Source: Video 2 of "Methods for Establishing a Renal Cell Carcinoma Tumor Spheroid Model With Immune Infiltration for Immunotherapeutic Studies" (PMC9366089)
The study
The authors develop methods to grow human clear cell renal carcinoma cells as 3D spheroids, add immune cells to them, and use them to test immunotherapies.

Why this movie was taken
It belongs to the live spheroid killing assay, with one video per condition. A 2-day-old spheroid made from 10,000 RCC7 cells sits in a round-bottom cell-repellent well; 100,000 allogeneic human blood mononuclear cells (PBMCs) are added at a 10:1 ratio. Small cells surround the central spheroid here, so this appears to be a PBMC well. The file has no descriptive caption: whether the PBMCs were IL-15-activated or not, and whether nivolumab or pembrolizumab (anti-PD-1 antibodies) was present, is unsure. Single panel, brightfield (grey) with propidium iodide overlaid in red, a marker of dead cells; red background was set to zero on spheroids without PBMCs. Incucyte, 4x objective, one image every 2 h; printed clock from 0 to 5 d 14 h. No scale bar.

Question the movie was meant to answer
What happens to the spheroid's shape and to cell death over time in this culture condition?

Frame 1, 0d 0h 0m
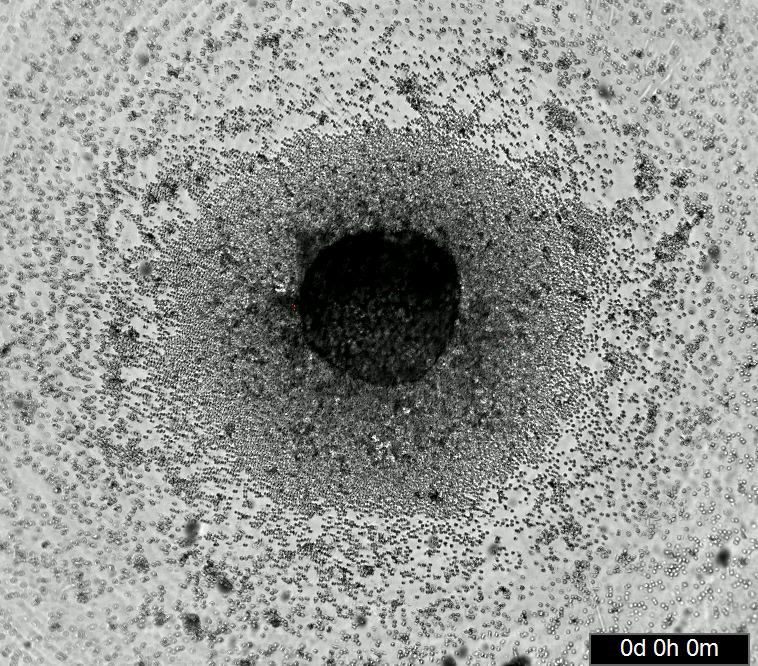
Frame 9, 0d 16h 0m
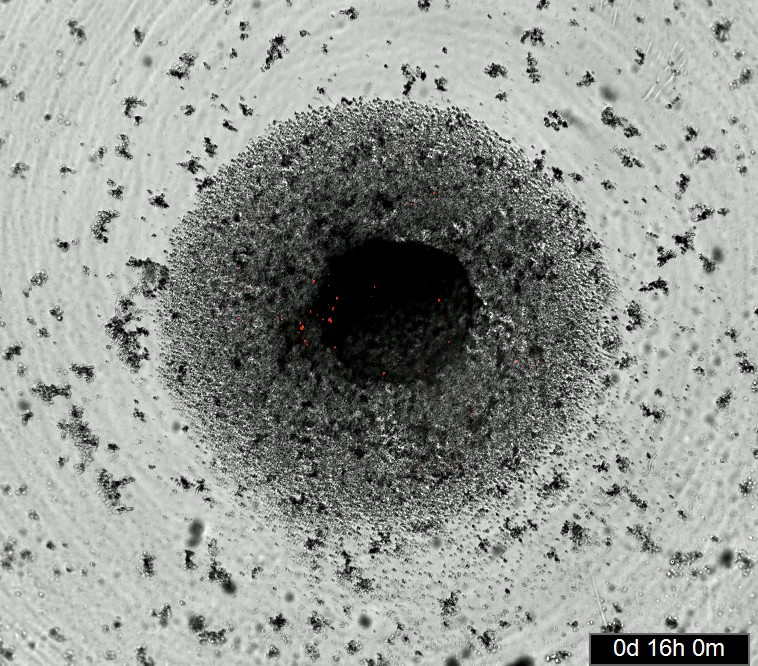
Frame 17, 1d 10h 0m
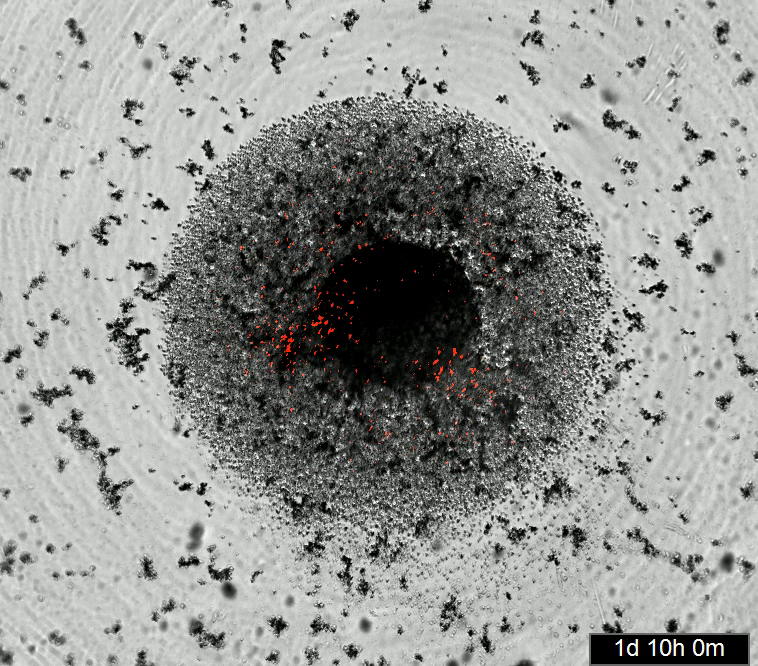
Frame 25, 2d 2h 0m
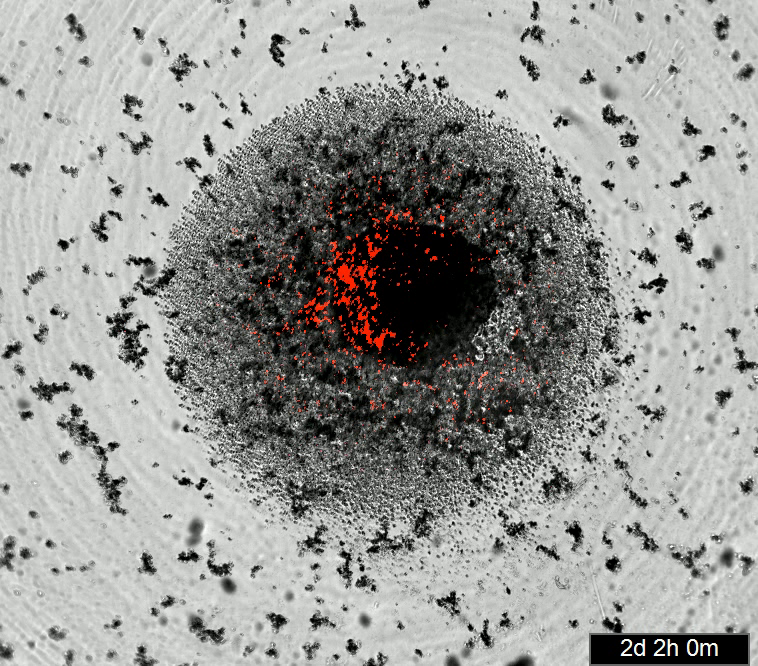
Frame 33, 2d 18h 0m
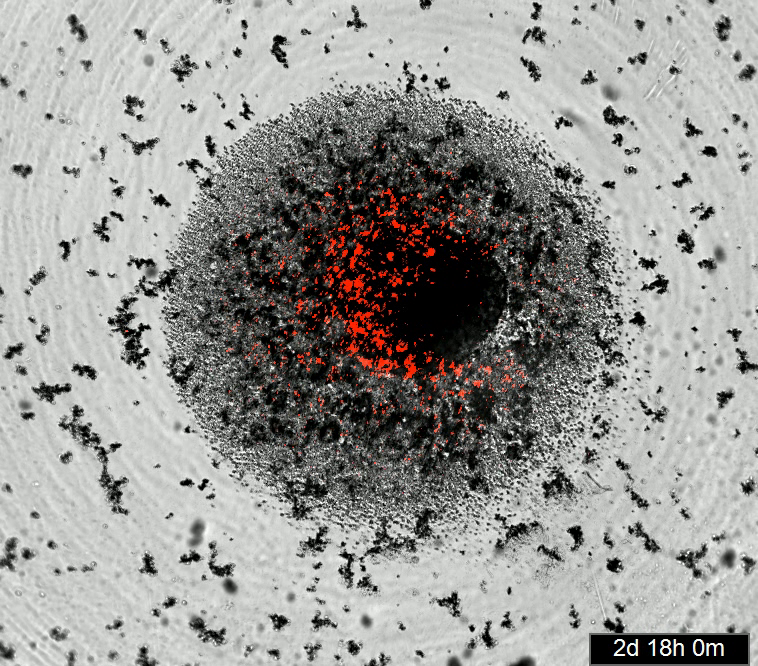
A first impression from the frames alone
The first dense death focus lies partly off the tumour, beside an early dark patch, before a band forms on the tumour margin. Seen: dark material abuts this flank within the first 10 h, with a few PI specks in and beside it. By 1d 6h one dense PI cluster lies in the carpet clearly outside the tumour outline, and a second, looser group lies on the tumour edge. The outer cluster is still present at 1d 14h, then becomes diffuse by 1d 18h to 1d 20h as the margin group grows into the lasting band. Inference: a local immune aggregate, a loosened tumour satellite or an initial defect in the tumour edge may predict where death starts. Because the first dense cluster is off-tumour, early PI here may report dead PBMCs or shed tumour cells rather than RCC7 death within the spheroid.

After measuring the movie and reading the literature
First dense death patch lies beside the tumour
In one well of a kidney-tumour spheroid with what appear to be unstimulated blood cells, the first lasting dense group of dead cells sat in a dark clump just outside the tumour; neither of two comparable wells repeated this, and which cells were dead is unknown.

The tests that would decide the mechanism were not possible: the cells are unlabelled, there is one focal plane, and only one well shows the sequence. The one test of prediction that could be run came out against it.

What is seen. A kidney-cancer spheroid sits in a carpet of human blood cells, in what appears to be the non-activated, untreated well (inferred from movie order and contents). A dark patch lies on its lower-left flank within hours, and that sector is the darkest of twelve from frames 4 to 22. In 9 of 9 frames from 12 to 20 the densest PI spot in the image lies 16-39 pixels outside the fitted tumour edge. In the five of these retested, this holds when the edge or threshold is varied. At frame 15 the sector holds 26 of 81 ring objects, against 17 at the 99.9th percentile of a random-angle null; frames 17 and 18 also pass, frame 13 is marginal, and frames 20 and 22 do not pass. The tumour margin on that flank then fills with PI.

Limits on the observation. This is the first lasting dense focus, not the first death. Early specks were on the tumour at frames 3-5, and at frames 9-11 the densest spot depended on threshold or lay on the tumour. Total red inside the tumour exceeded the patch until frame 14. The outer cluster does not fade by frame 22, as the first reader wrote; it is denser than at frame 15 and is overshadowed.

What is untested or contradicted. The stained cells may be blood cells, shed tumour cells or both. A torn tumour edge remains possible. The suggestion that an early dark patch predicts where attack starts fails in 0 of 2 comparable wells: the darkest sector and the strongest off-tumour PI sector never coincide in 11 tested frames. In this well a second off-tumour group formed in a light sector. Thickness explains part of the PI enrichment. The caution that early PI here cannot be assigned to tumour cells inside the spheroid is supported for this well.

The paper's Fig 6 and supplements do not report any of this. The nearest paper opened, PMC8744335, already shows dead T cells adding red signal to spheroids. Only the timed off-tumour-then-margin sequence, in one well, is left. I rate it an ordinary assay caution. Two-colour labelling of tumour and CD45+ cells across the ten replicate wells would settle it.

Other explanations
1. Loosened RCC7 satellite or torn tumour edge (about 25%). For: a dark bump abuts the flank from frames 1-2, the left edge retreats from about x=300 to 320 by frame 6, and the clump lies against the tumour from frame 20. Against: a lighter gap at frames 13-15. Unlabelled 4x images cannot exclude it.
2. Out-of-focus or projected part of the spheroid (about 10%). For: single-plane widefield in a round-bottomed well. Against: the PI cluster is separated from the outline. No z data, so untested.
3. Thickness alone, more overlapping cells per pixel (about 10%). For: dark areas carry about twice the PI of light ones in the far carpet (frames 32-54), and at frame 26 matched dark areas elsewhere reach 6-11.5% v 28.8% in the patch. Against: equally dark areas in the rest of the ring are 0% at frames 15 and 18, but these are only 189-205 pixels.
4. Display or noise artefact: unlikely at frames 15-18 (angular null, threshold changes, 0 red pixels in no-PBMC wells at those times).

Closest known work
Nearest, PMC8744335 (opened): control T cells raised red dead-cell signal on BT474 spheroids partly because dead T cells settled on them; dead tumour and CAR T cells were loosely attached. Same: dead-cell dye in co-culture is not tumour-specific. Differs: end-point, not a timed focus beside the tumour before a margin band. What is left as new is only that sequence, in 1 well.
PMC9166723 (opened): first T cells promote further accumulation, killing is cooperative, fragments are shed close in time to first caspase signal. Differs: antigen-specific mouse T cells in gel droplets.
PMC12520373 (opened, passages): PI with labelled tumour cells and NK cells; mentions budding and irregular surfaces; no such sequence in the passages read.
PMC5951939 (opened, passages): gamma-delta T cells degrade colon spheroids; no such sequence in the passages read.
PMC8197009 (not opened, search entry): RCC spheroids with immune cells, infiltration.

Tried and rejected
- Early dark patch predicts the PI side: 0 of 2 comparable wells; darkest and top-PI sectors never coincide in 11 tested frames.
- Threshold segmentation merged patch and tumour; its counts were dropped for the ellipse fit. That segmentation would count the patch as tumour, so 'off-tumour' depends on the fitted smooth outline.
- Does the patch move with the tumour: carpet tracking too poor to compare; tether untested.
- PI simply marks any dark clump: far clumps 1.3-2.4%, but darkness and frames were not fully matched.
- Cluster 'becomes diffuse': rejected.
- Spheroid size as the cause of the difference: Video 2 is smallest of the three (radii 70-84 v 97-119 px), n=3, untested.

